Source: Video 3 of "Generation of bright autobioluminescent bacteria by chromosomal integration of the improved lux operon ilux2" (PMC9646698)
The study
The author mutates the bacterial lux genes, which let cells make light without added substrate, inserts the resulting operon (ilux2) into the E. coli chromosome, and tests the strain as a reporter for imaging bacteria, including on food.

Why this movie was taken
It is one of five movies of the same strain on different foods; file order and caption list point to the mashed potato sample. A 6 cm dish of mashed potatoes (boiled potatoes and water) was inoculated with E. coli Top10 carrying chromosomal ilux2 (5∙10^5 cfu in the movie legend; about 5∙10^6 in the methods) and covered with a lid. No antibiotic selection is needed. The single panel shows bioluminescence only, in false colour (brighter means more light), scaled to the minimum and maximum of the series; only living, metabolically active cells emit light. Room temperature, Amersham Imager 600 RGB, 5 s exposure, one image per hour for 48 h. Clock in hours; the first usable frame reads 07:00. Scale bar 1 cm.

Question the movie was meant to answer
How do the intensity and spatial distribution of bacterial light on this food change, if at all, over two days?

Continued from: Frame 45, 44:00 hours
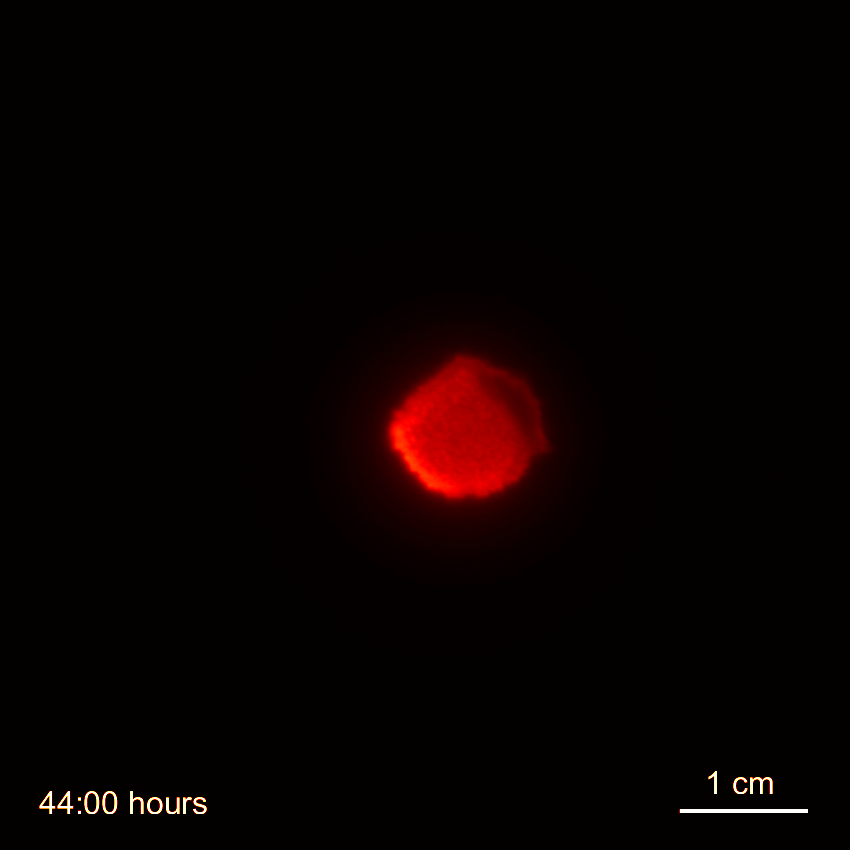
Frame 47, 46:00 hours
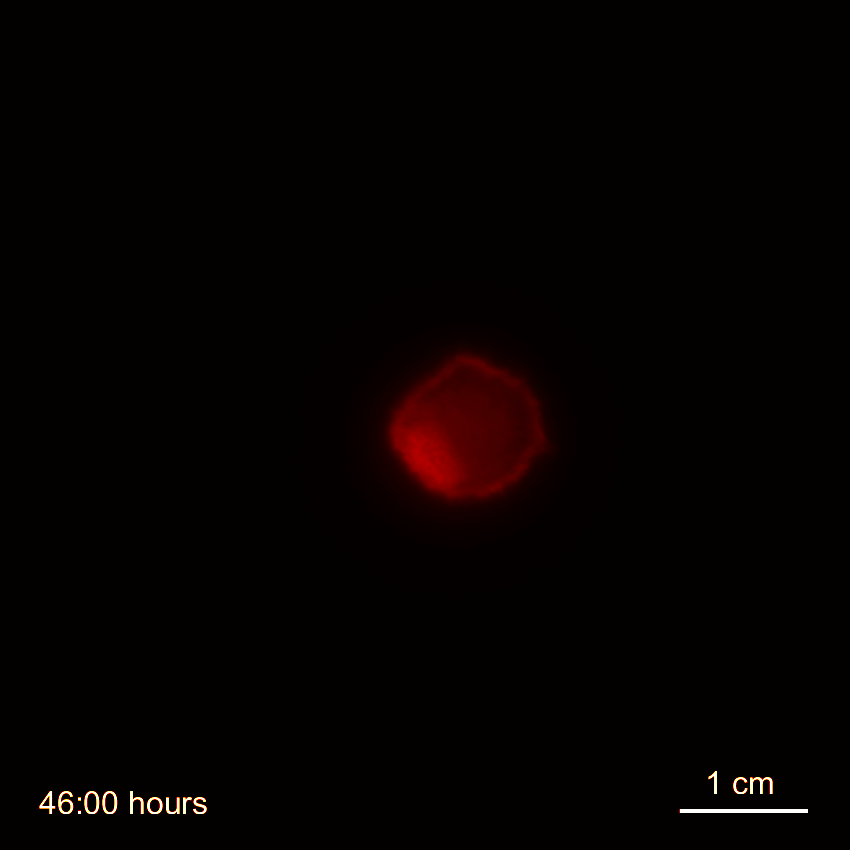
The bacteria's shutdown has swept across almost the whole population as a wave that starts from the flank that failed first. Cells keep strong, grainy emission only in a pocket about 3 mm deep on the opposite flank, and even these are dimmer than at 44 h. The boundary nears mid-patch by 45 h and has travelled about 5 mm in two hours, with shorter advances inward from the top corner and the projection. It also speeds up, from a little over 2 mm in the first hour to nearly 3 mm in the second, and its edge grows more gradual as it crosses the middle.

An accelerating, blurring boundary makes my suggestion of simple diffusion from one side unlikely. More probably, cells across the patch crossed a threshold in staggered order as oxygen, pH or remaining nutrients changed along a gradient. A spreading film of unseen microbes is possible too, though such a film would more naturally keep a sharp front.

A thin line of margin cells now outlasts the interior nearly all round except at the pocket, so edge access to air or fresh potato still helps somewhat. The dimmed area keeps a weak, smooth glow, probably residual activity mixed with scattered light, so these cells are not shown to be dead. The outline holds.

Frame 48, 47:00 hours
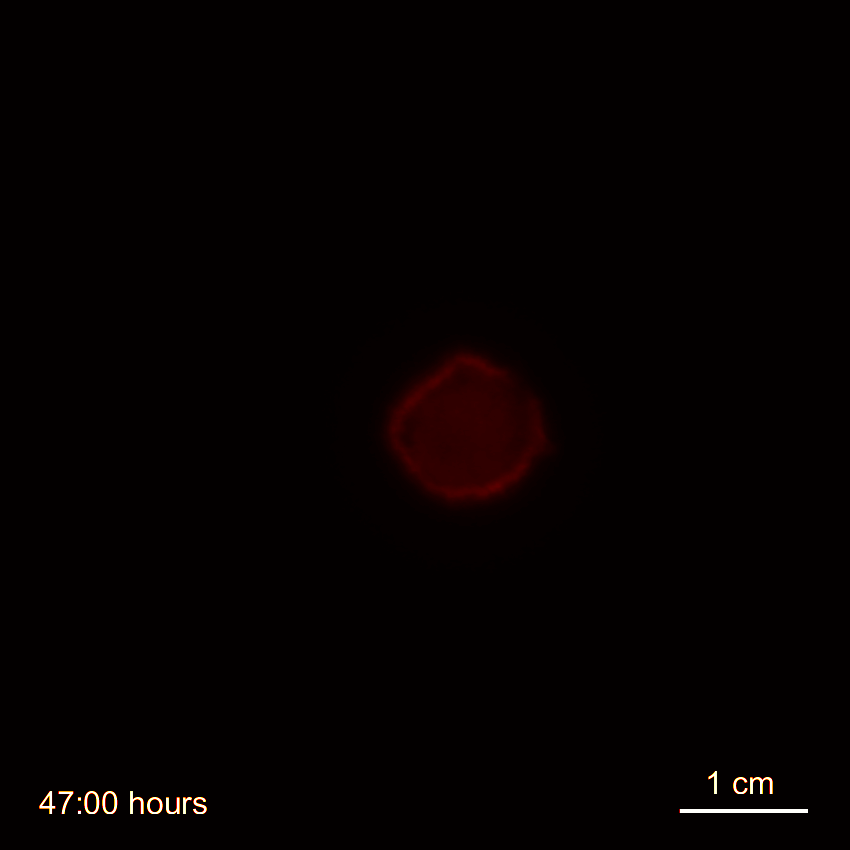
The bacteria have completed their interior shutdown: the last strongly active pocket collapses within one hour, its emission falling about three- to fourfold and its grains disappearing. These cells end at the same low level as those that failed earlier, so the wave was probably a staggered crossing of one limit, such as oxygen, pH or nutrients, although spreading unseen microbes remain possible.

Margin cells now form the brightest population, a line about 1 mm wide that loses only a fifth to a third of its light over most stretches away from the pocket. They probably keep better access to air or fresh potato. That protection is not permanent: the line loses about half its light and breaks on the flank that failed first, between the top corner and the projection.

The interior dims further, partly through losing scattered light from the pocket. Yet on most sides its centre stays brighter than the band just behind the margin, which scatter from the rim alone would not produce, so some central cells probably remain metabolically active. The outline holds, and lost light still does not prove death.

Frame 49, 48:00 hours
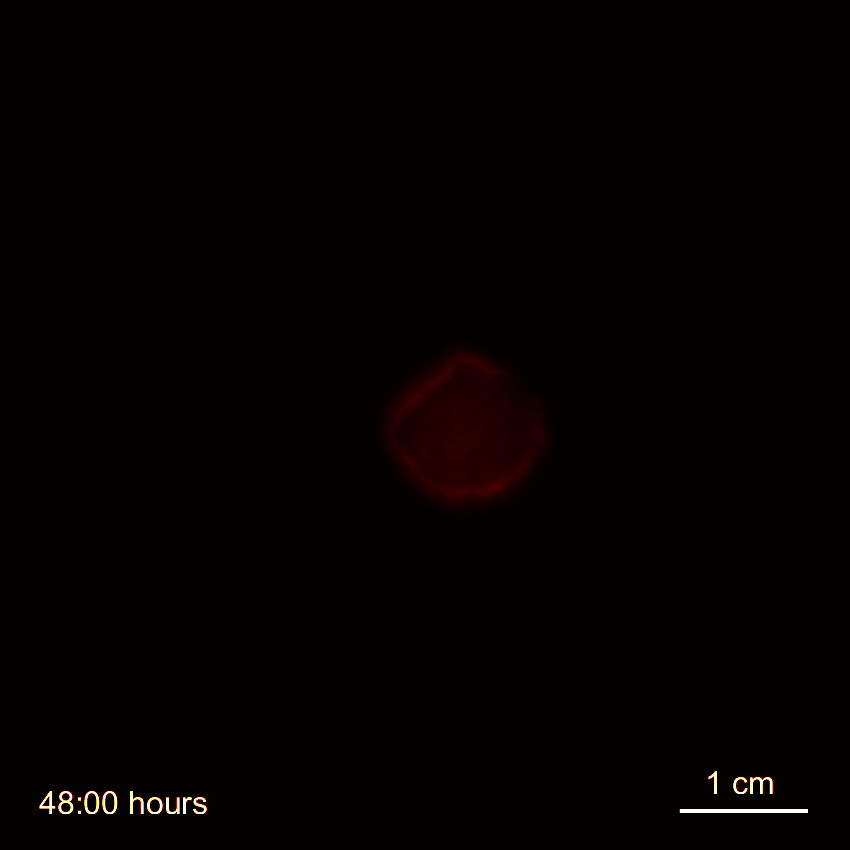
The bacteria keep losing light after the wave has passed, and even the protected margin cells are now shutting down. Their line dims by a fifth to a third in this hour over most of its length, far more gently than the last pocket's collapse. The margin's access to air or fresh potato therefore probably delayed the failure rather than preventing it. Loss remains uneven: the flank that failed first loses more than half of its edge line, and the stretch down to the projection fades almost to interior level, while the other edges still glow.

The central cells dim least, by only about 15%, against about 30% in the dark band behind the margin, and they keep a faint, mottled emission above that band. This fits residual metabolism in a surviving subset better than scattered light, which should be smooth. The mottling does not follow the bright grains seen earlier, so the cells still glowing are probably not the formerly most active clusters.

Over two days the population brightened in place, shifted its activity to the rim while creeping outward only a few tenths of a millimetre, then largely went dark, ending at about 7% of its peak light. Neither the trigger, whether oxygen, acid, starvation or competitors, nor cell death can be determined from light alone; plating for viable counts would help.

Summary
E. coli carrying chromosomal ilux2 make light from O2, reduced flavin and a self-made aldehyde, so emission reports cell number multiplied by metabolic state. Light is first detectable at 3 h, and from 7 to about 20 h the bacteria brightened steadily within one patch about 1.2 cm wide. If light per cell were constant, the doubling time would lengthen from about 2 h before 10 h to 2.5 h by 13 h and 3.5 to 4 h by 20 h, so they were probably dividing in place and gradually slowing. The centre slowed first, peaked near 24 h and dimmed, while rim cells brightened until about 27 h, leaving a bright ring by 29 h. Probably the interior ran short of nutrients or oxygen while the rim drew on uncolonised potato, onto which it crept very slowly. From about 38 h one flank failed, while the opposite rim briefly brightened again. A wave of dimming then crossed the patch between about 43 and 47 h, and by 48 h only a thin margin and a faint centre still glowed. Oxygen shortage, acid, starvation or unseen competitors could have caused this shutdown; light alone cannot say which. The same strain on egg yolk still glows brightly at 48 h, so the shutdown depends on the food or sample and is not a fixed property of the strain.

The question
The movie answers the question clearly for light. Intensity rises about 100-fold from 7 h to a whole-patch peak at 26 h (24 to 27 h in most places, later at the very edge), then falls to about 7% of that peak by 48 h. Distribution also changes: centre-weighted at 7 and 17 h, ring-shaped at 29 h, one-sided at 44 h, and a broken edge line with a faint centre at 48 h. The colonised area changes little: the margin advances about 0.3 mm between roughly 22 and 40 h and the projection about 0.7 mm. The movie answers only partly for the bacteria themselves, because it cannot separate cell number from light per cell, or inhibition from death. It shows one sample, and light in the first 2 h is below detection.

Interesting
First, a shutdown wave crossed about 5 mm in two hours (44 to 46 h), speeding up as it went, then the last pocket collapsed by 47 h. The wave itself is clear; its cause is not. Acceleration and a blurring front favour cells crossing an oxygen, pH or nutrient limit in staggered order, but other microbes may spread. Oxygen and pH microsensors, uninoculated potato, and plating or 16S sequencing from both sides of the boundary would discriminate.

Second, rim cells outshine the interior from about 26 h, and a margin line outlasts the wave. I am confident of the pattern and moderately confident that edge supply of nutrients or air explains it, since the margin was already gaining faster than the centre by 20 h. Adding sugar or amino acids to the centre, or raising oxygen, should rekindle whichever is limiting.

Third, at 48 h central cells keep a mottled glow above a darker band behind the margin and dim least in the last hour, in a pattern unrelated to the earlier bright grains. They may be a less depleted or more tolerant subset, but the signal is weak, so confidence is low. Viable counts and live/dead staining by zone, plus replicate dishes, would test this.

